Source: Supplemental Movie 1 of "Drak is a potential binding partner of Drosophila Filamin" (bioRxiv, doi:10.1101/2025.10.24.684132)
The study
The authors ask whether the kinase Drak, which can phosphorylate myosin light chain, and the actin-crosslinking, force-sensing protein Filamin (Cheerio) work together in Drosophila, using binding assays, live imaging and mutants in early embryos and developing indirect flight muscles.

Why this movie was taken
It accompanies the live imaging of flight muscle development in the thorax of living pupae, at a stage after the myotubes have attached to tendon cells. The pupa carries Drak tagged with GFP at its own gene (orange) and a Filamin-mCherry fusion (blue), which the authors use to mark tendon cells; overlap appears white. No mutant or drug treatment is stated. Bright, round, free-moving cells can be autofluorescent, as the authors saw in the GFP channel of controls. Single view, one confocal section, 60x objective. The clock shows hours:minutes after pupal formation, 28:20 to 40:18. The stated interval is 1 min, but the file has about 360 distinct frames, suggesting about 2 min between different images. No scale bar; acquisition pixel size 0.099 µm.

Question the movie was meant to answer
Where are Drak and Filamin found in the myotubes and tendon cells, and how do their signals and the shape of the muscle change over time?

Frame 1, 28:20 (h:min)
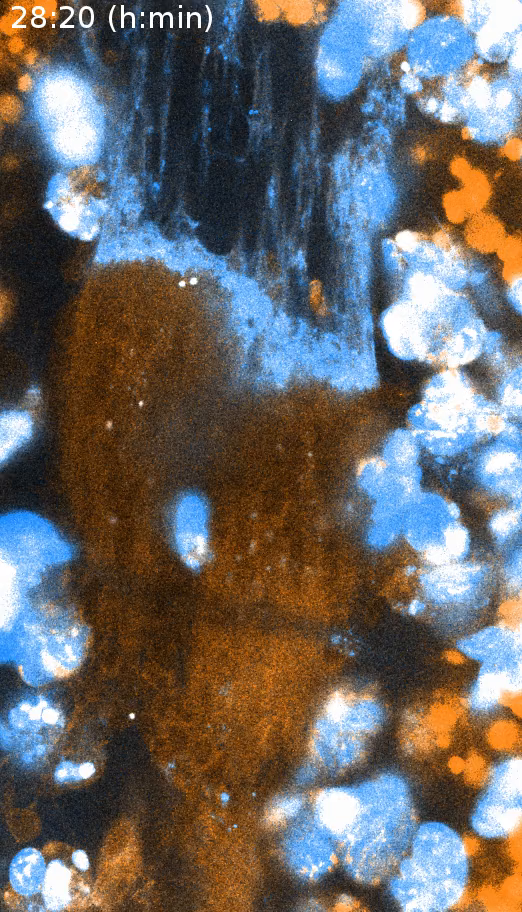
The system is a developing indirect flight muscle joined to its tendon. Multinucleate myotubes hold onto specialised epidermal cells, the tendon cells, through integrin-based junctions. From other work, attached flight muscle myotubes build up tension and compact until about 32 h, while tendon cells form long extensions that anchor them, and the first myofibrils assemble at this stage [PMC6005683]. Drak could raise actomyosin contractility by phosphorylating myosin light chain, and Filamin could crosslink actin and sense the resulting force, so the movie asks where each protein sits as the tissue is loaded and reshaped.

At 28:20 attachment is already established. The myotubes carry Drak-GFP as a weak, fairly even cytoplasmic signal with a few small puncta. The tendon cells are not empty of it: their cap and processes show GFP-channel signal about as strong as the muscle's, although autofluorescence or spill-over could add to it. Filamin-mCherry is concentrated in the tendon cells, as a dense band capping the stepped, rounded muscle ends, and continues into thin parallel processes running away from the muscle along its axis. That alignment fits cells under tension, though force is not measured here. The bright rounded cells around the muscle, and the one lying over or between myotubes, are probably haemocytes or fat body cells; autofluorescence may contribute, so their overlap is poor evidence of Drak–Filamin colocalisation.

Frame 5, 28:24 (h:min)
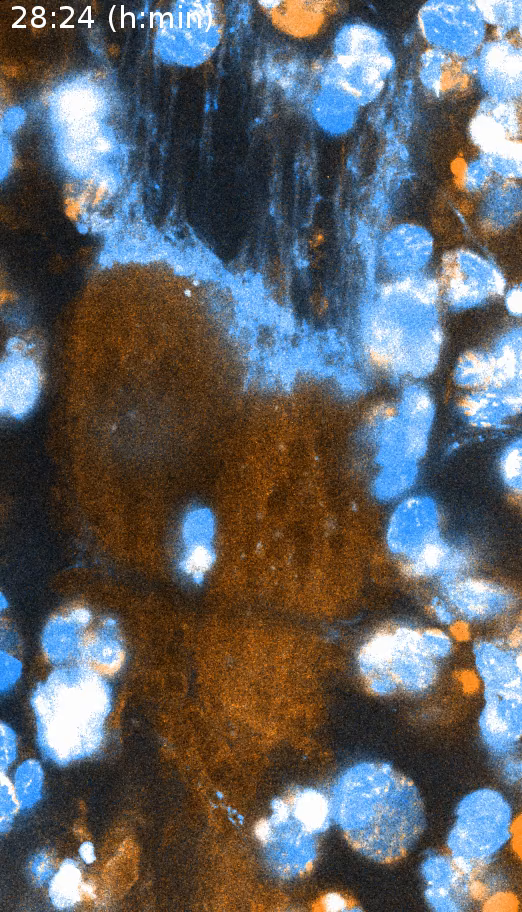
Over these four minutes the muscle–tendon unit holds steady while the loose cells around it move. The tendon cells' Filamin-mCherry band still caps the same stepped myotube ends, and its processes keep their alignment, so attachment is stable and any compaction is too slow to detect yet. Drak-GFP remains diffuse in the myotubes, with no build-up at the tips.

The rounded cells beside the muscle shift by up to about a cell width between images, in differing directions, and several change outline. Haemolymph flow and body movements could carry them, and active crawling of haemocytes could add to this; the interval is too coarse to separate the two. By contrast, the cell over or between the myotubes barely moves, so it is probably wedged or adherent there. The hazy patch now over one myotube, and the softer lateral edge of the tendon sheet, more likely reflect cells or tissue shifting through the focal plane than protein redistribution.

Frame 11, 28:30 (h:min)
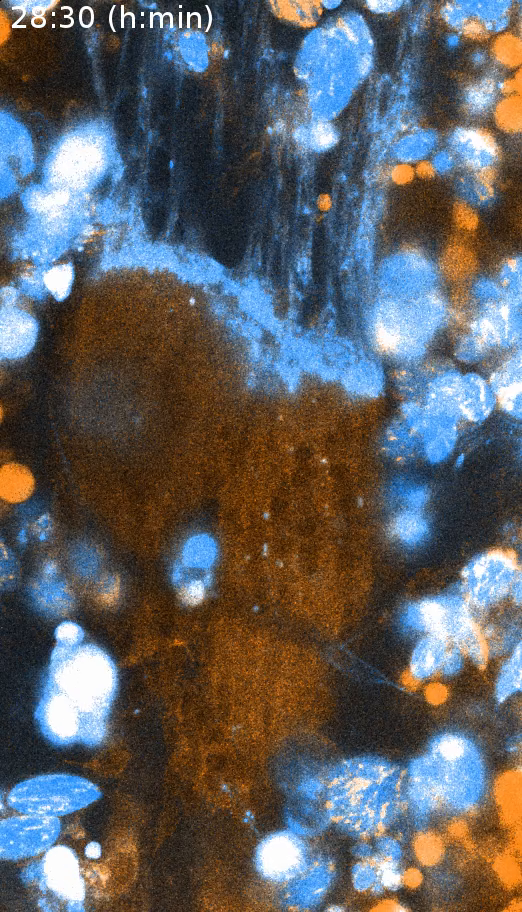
The muscle-tendon unit is still holding its shape. The myotube ends stay put under the tendon cells' Filamin-mCherry cap, Drak-GFP remains diffuse with no build-up at the tips, and no shortening is detectable. The cap's lateral edge is crisp again and reaches the flank of the neighbouring myotube, as loose cells beside it rearrange. This supports the earlier reading that its softness came from focus or overlying cells, not lost Filamin.

A fine, faintly Filamin-mCherry-positive strand now spans from the muscle's flank to the loose cells, in line with the dark cleft crossing the myotubes. Only a short stub was visible at 28:24, and most of its length appears in the last four minutes. It could be a motor nerve branch, a tracheal branch or a cell process. A pre-existing strand tilting into the section or being uncovered is likelier than growth this fast.

The rounded cells keep drifting and changing outline, while the wedged cell stays in place.

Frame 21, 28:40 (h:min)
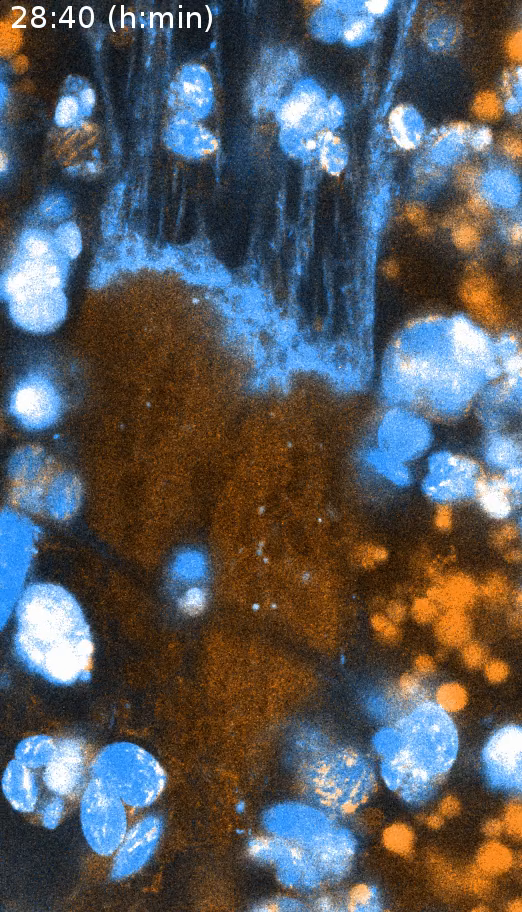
The muscle-tendon junction still holds its position, with no measurable shortening. The myotube ends remain under the tendon cells' Filamin-mCherry cap, and Drak-GFP stays diffuse without enrichment at the tips. The cap now looks more mesh-like and its processes more separated, with a crisp bundle along one side. This could be early sorting of the tendon processes, but the muscle flanks also look slightly narrower, so a small shift of the section explains it as well.

The fine strand at the muscle's flank faded within minutes, supporting a structure passing through the section rather than growth. The dark cleft can now be followed obliquely across both myotubes, past the wedged cell, so an unlabelled nerve or tracheal branch crossing the muscle is plausible.

Loose cells have moved among the tendon processes without visibly bending them. Droplets with signal only in the GFP channel have gathered beside the muscle, probably autofluorescent fat body material rather than Drak.

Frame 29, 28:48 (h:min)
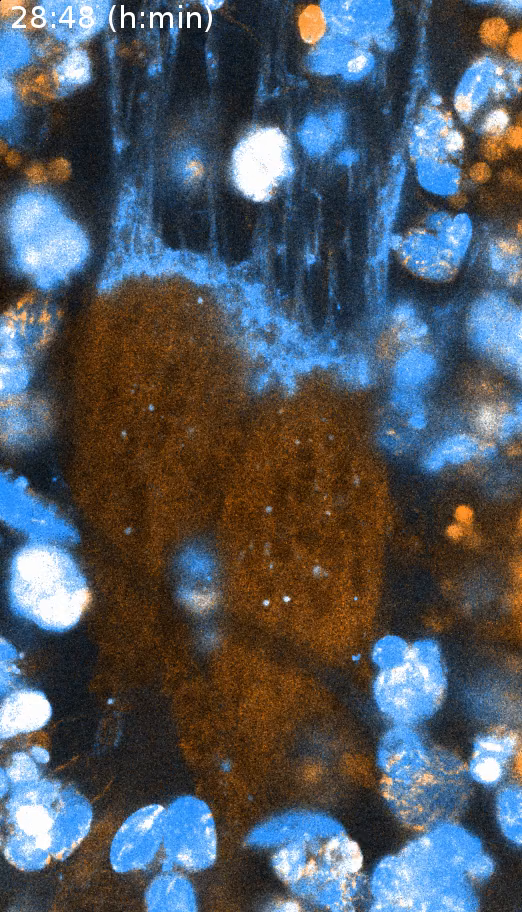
The myotubes remain anchored and have not measurably shortened. The paired puncta in one myotube and the punctum just below the tendon cap keep nearly the same spacing, and both drift slightly sideways along with the tip, so the muscle moved as a unit.

What changes is which part of the muscle lies in the section. The flank of one myotube now bulges outward as a smooth, clear edge, while farther from the tendon a dark space opens beside the other. Opposite changes on the two sides within eight minutes fit a tilt or depth shift, or loose tissue moving off the flank, better than contraction. The slight narrowing noted at 28:40 was therefore probably not compaction. The crisp tendon bundle has also softened, weakening the idea of sorting processes.

Drak-GFP remains diffuse, and Filamin-mCherry still caps the tips. Most GFP-only droplets beside the muscle have drifted away, as expected of loose material. A second small body now lies below the wedged cell, perhaps another part of it.

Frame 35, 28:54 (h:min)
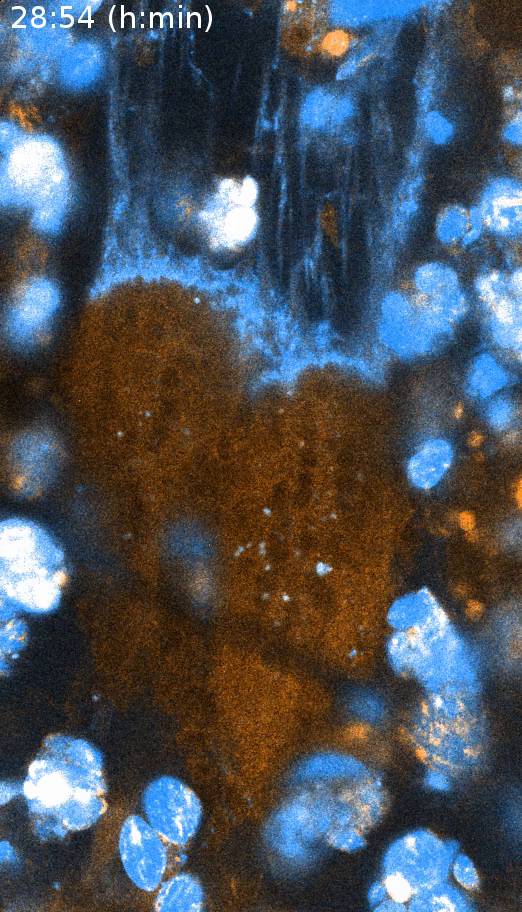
The muscle–tendon unit still holds its position. The myotube tips and the punctum just below the tendon cap have hardly moved, Drak-GFP shows no enrichment there, and no shortening is detectable. The flank that bulged at 28:48 has lost its sharp edge, the wedged cell has dimmed, and some puncta in the adjacent myotube have faded while others appeared. This fits continued drift in depth, not transport or assembly of Drak or Filamin.

A bright loose cell among the tendon processes moves steadily toward the junction and changes from round to lobed, exposing a process beside it. The process stays straight, so the cell probably slid past without pushing on it. A haemocyte squeezing through the gaps could do this, as could a passive, rotating cell clump.

A small spindle with signal only in the GFP channel has emerged between the processes, aligned with them. It could be a sliver of Drak-positive muscle or a trapped autofluorescent fragment; whether it persists may help to distinguish them.

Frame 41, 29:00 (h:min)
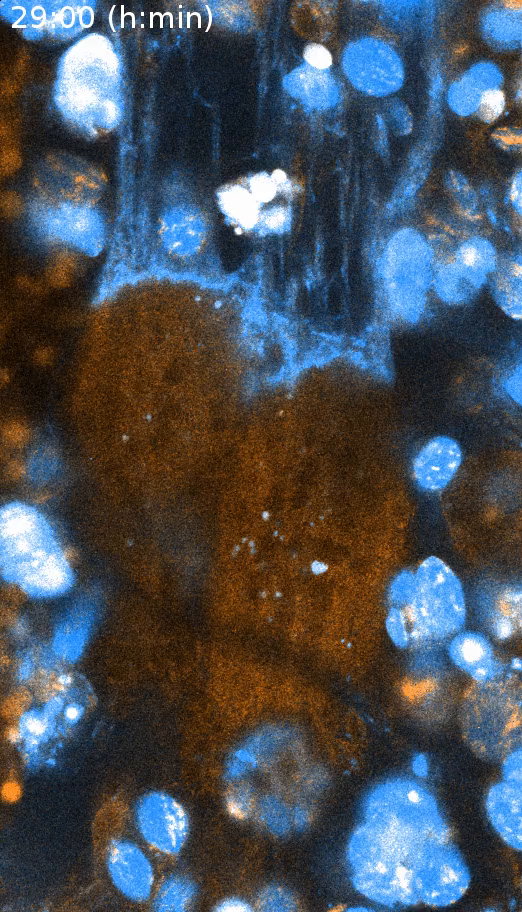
The myotubes remain anchored with no measurable shortening: the tips stay under the tendon cells' Filamin-mCherry cap, and Drak-GFP is still diffuse. A second punctum appears beside the one just below the cap. With only two puncta, this could be small depth drift and is not evidence of Drak recruitment.

The wedged cell fades almost completely, while the main puncta cluster in the neighbouring myotube keeps its arrangement. The cell itself therefore probably slipped out of the section, so my earlier reading of a firmly lodged cell, dimmed by drift of the section, now looks too strong. The Filamin-mCherry-positive strand reappears in line with the dark cleft, favouring a persistent nerve or tracheal branch.

Among the tendon processes, the bright loose cell stops approaching the junction, shifts sideways and goes from compact to strongly lobed, as a crawling haemocyte or a rotating clump might. Another rounded cell sharpens nearby. The GFP-only spindle has gone, so it was probably a passing fragment or a structure leaving focus rather than stable muscle.

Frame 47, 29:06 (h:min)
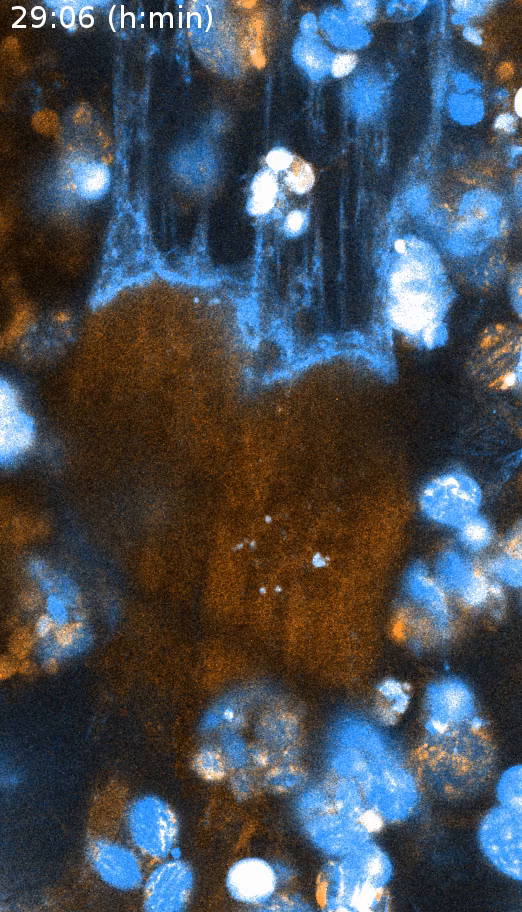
The muscle–tendon unit remains anchored, with the myotube tips still under the tendon cells' Filamin-mCherry cap and Drak-GFP still diffuse. The pair of puncta below the cap persists, so those are stable structures, but no Drak has built up around them. The neighbouring myotube's puncta end slightly closer together along its axis. With the tips stationary, a small tilt explains this as well as local compaction.

The tendon cells' architecture is clearer. Their processes flare into triangular, mesh-like bases where they join the cap, as expected where slender load-bearing extensions spread onto a broad attachment. The gaps between them clear partly because a rounded cell leaves the junction and blurs, so this may be better exposure rather than remodelling.

The bright cell among the processes now resolves into separate round bodies while hardly advancing. A vacuole-filled haemocyte or loosening fat body clump is plausible. Farther along the muscle, loose cells crowd in, and the cleft and Filamin-mCherry-positive strand fade from the section.

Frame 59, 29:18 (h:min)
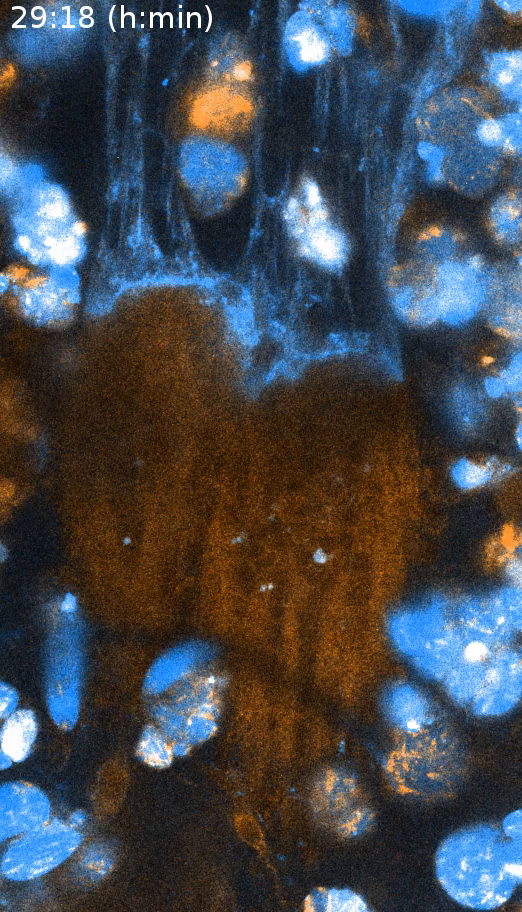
The myotubes stay anchored and do not measurably shorten. Their tips keep their stepped outline under the tendon cells' Filamin-mCherry cap, and the brightest punctum stays a constant distance from it. The pair below the cap has faded, so its persistence at 29:06 was brief, probably depth drift.

A large, lobed Filamin-mCherry-positive cell or clump slides from over the muscle to its flank, mostly in the first four minutes, then settles there with a smoother outline. Its departure re-exposes the oblique cleft, which was therefore partly hidden rather than lost; fine Filamin-mCherry puncta lie near its end, and muscle continues beyond it. This strengthens the case for an unlabelled nerve or tracheal branch.

Drak-GFP shows clearer lengthwise streaks in one myotube. These could be cytoplasm between nuclei or early filament bundles, but a depth change may simply reveal them.

Among the still-straight tendon processes, the bright loose cell compacts, then elongates, consistent with squeezing or rotation.

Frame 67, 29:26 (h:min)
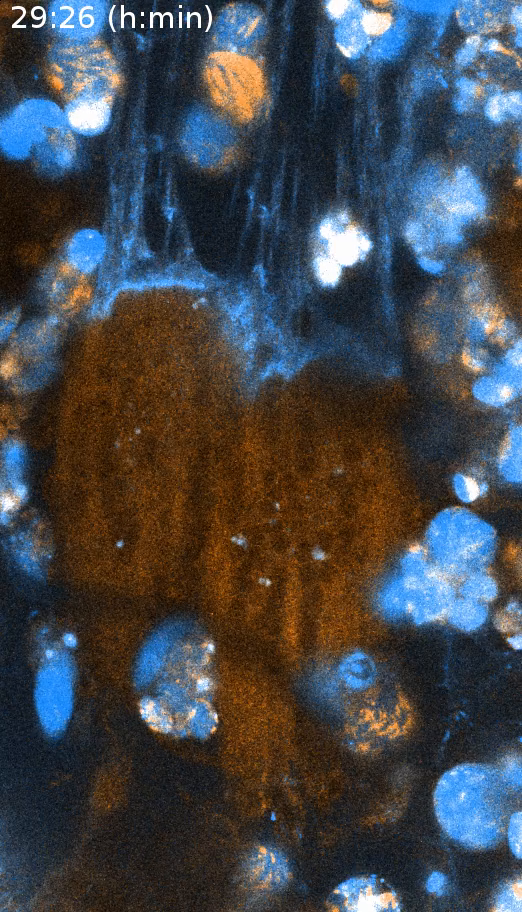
The myotubes hold their length and anchorage: their tips stay under the tendon cells' Filamin-mCherry cap, and the main puncta keep nearly the same spacing. The cap over one tip turns hazy at the end while its neighbour stays sharp, and a punctum pair reappears just below the sharp part, so slight tilt is likelier than Filamin loss or Drak recruitment.

The lengthwise Drak-GFP streaks persist and now show in both myotubes. This supports real axial organisation of the cytoplasm, perhaps around nuclei or early filament bundles, though it need not be newly formed.

The large clump at the muscle flank, which I described as settled, becomes strongly lobed and withdraws outward mainly in the last few minutes, exposing a faint Filamin-mCherry-positive strand. A cell with a GFP-only mesh moves in over the end of the cleft. The bright cell among the tendon processes shrinks to one or two round bodies, then reappears as a cluster, fitting rotation or movement through depth better than division.

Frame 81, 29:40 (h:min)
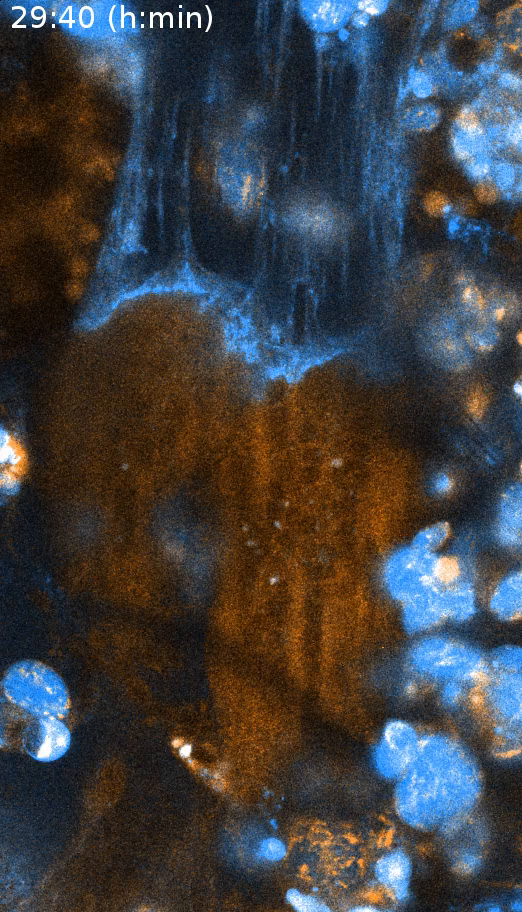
The muscle–tendon unit stays anchored without measurable shortening. The notch between the two tips and the main punctum deeper in one myotube keep their spacing, and Drak-GFP still does not build up at the ends. The tendon cells' Filamin-mCherry cap now runs more continuously over both tips and extends farther down one flank into a broad, flared base. Over the same minutes that myotube dims and loses puncta, while its neighbour's lengthwise Drak-GFP streaks sharpen. A tilted or shifted section explains all of this better than Filamin recruitment, and the streaks' persistence strengthens the case for real axial organisation.

The cell lying over or between the myotubes moves toward the tendon, narrows along the muscle axis and blurs, mostly between about 29:28 and 29:36. It may be squeezing between myotubes, but sinking out of the section would look similar. The cell with the GFP-only mesh slides away from the tendon, uncovering the cleft's far end, while other loose cells close over the Filamin-positive strand. The bright cluster among the tendon processes fades into haze, leaving them straight.

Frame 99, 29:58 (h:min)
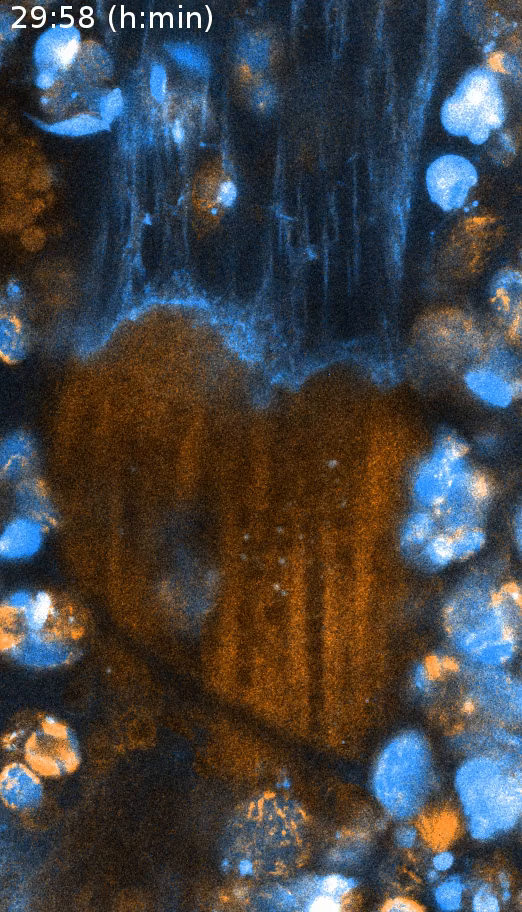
Axial order inside the myotubes is now plain. Drak-GFP forms parallel lengthwise streaks separated by dark lanes in both cells, and one lane near the cleft keeps its place for most of the interval. That persistence argues for real structure, either rows of nuclei or bundles that exclude Drak. In other work, flight muscle myofibrils first assemble at about this age, but no marker here identifies them.

The muscle stays attached, but its taller, domed tip has begun to recede: the gap between that tip and a punctum deeper in the same myotube closes by nearly a tenth, while the neighbour's tip holds still. This could be the start of compaction in one myotube, or the section sliding off the dome. Drak still does not build up at the tips. The tendon cells' Filamin-mCherry cap becomes thinner and dimmer but follows both tips out to the far flank, and the GFP-channel signal among the tendon processes has faded strongly since 28:20.

The oblique cleft opens into a continuous band across both myotubes, further supporting a crossing nerve or trachea. The wedged cell sharpens and shifts back away from the tendon, so its earlier advance was not sustained. An oval loose cell moves along the flank to the cleft's end.

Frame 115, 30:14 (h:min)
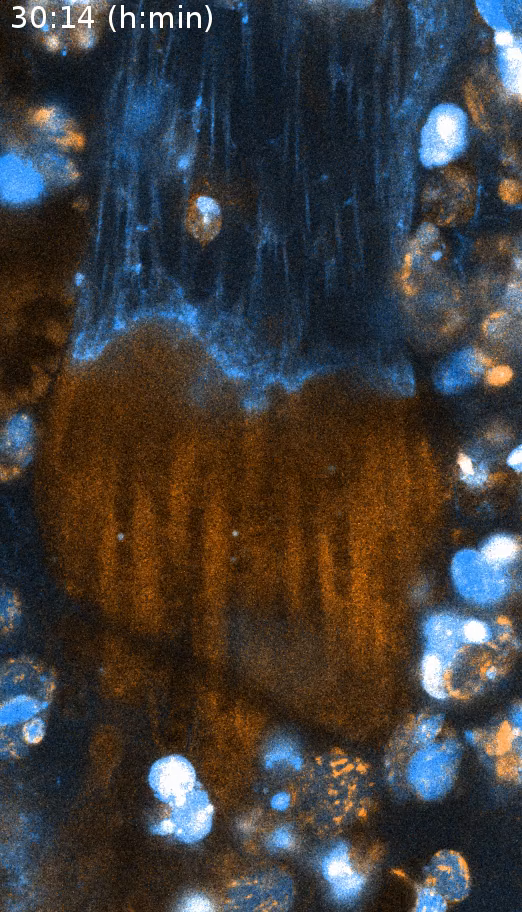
The taller myotube keeps drawing back. Its domed tip recedes farther than its neighbour's, closing the gap to a punctum in the same myotube by a further 6% or so, while the neighbour's tip and its punctum shift together. Meanwhile the belly broadens on both flanks and the oblique cleft edges closer to the tips. A shorter, thicker shape is what compacting flight muscle takes on near this age. The punctum staying in view speaks against a large change of depth there, but a section moving down a dome and toward the muscle's widest plane could still contribute.

Depth does change elsewhere: between about 30:08 and 30:12 the wedged cell vanishes from one myotube, a haze appears over the other near the cleft, the puncta change and the cleft blurs. At the same time Drak-GFP streaks sharpen in the first myotube. Some dark lanes look short and tapered, favouring rows of nuclei over continuous bundles, though no nuclear marker confirms this. Drak still does not accumulate at the tips.

A small rounded cell stays between the straight tendon processes, probably trapped. The oval cell leaves the cleft's end and turns.

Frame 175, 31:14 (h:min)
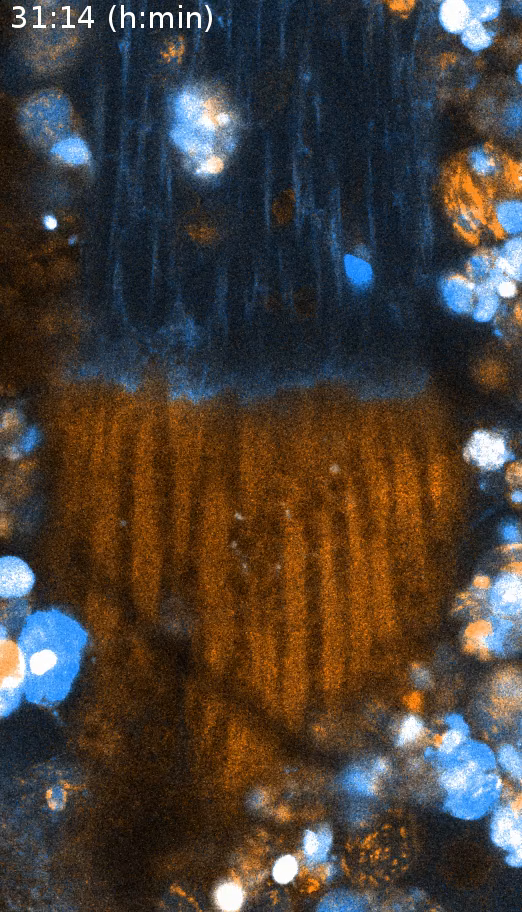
The myotubes now show regular axial order: Drak-GFP streaks, already sharper by 30:24, become long, nearly parallel bands running from near the tips almost to the cleft. Their persistence through changing focus confirms real internal organisation. In other work, assembling myofibril bundles and rows of nuclei share this layout at about this age; the long lanes make the short nuclear gaps I favoured at 30:14 less certain, and nothing labels either structure here. Drak-GFP in the muscle is also brightening, while the tendon's signals are not.

The taller, domed tip recedes throughout the hour until both tips form an almost straight front. It closes on a punctum tracked in the same myotube by more than a quarter, while the neighbour's tip keeps its distance from its own punctum. Selective compaction of the taller myotube, evening out the attachment, would do this. From about 30:34 the dome and the tendon cells' Filamin-mCherry cap also turn hazy, so part of the change is the dome leaving the section. The belly widens somewhat further, as compaction would predict. Drak is still not enriched at the tips.

A vacuole-filled cell, perhaps fat body or a haemocyte, approaches the junction until 30:44, then retreats without visibly bending the tendon processes.

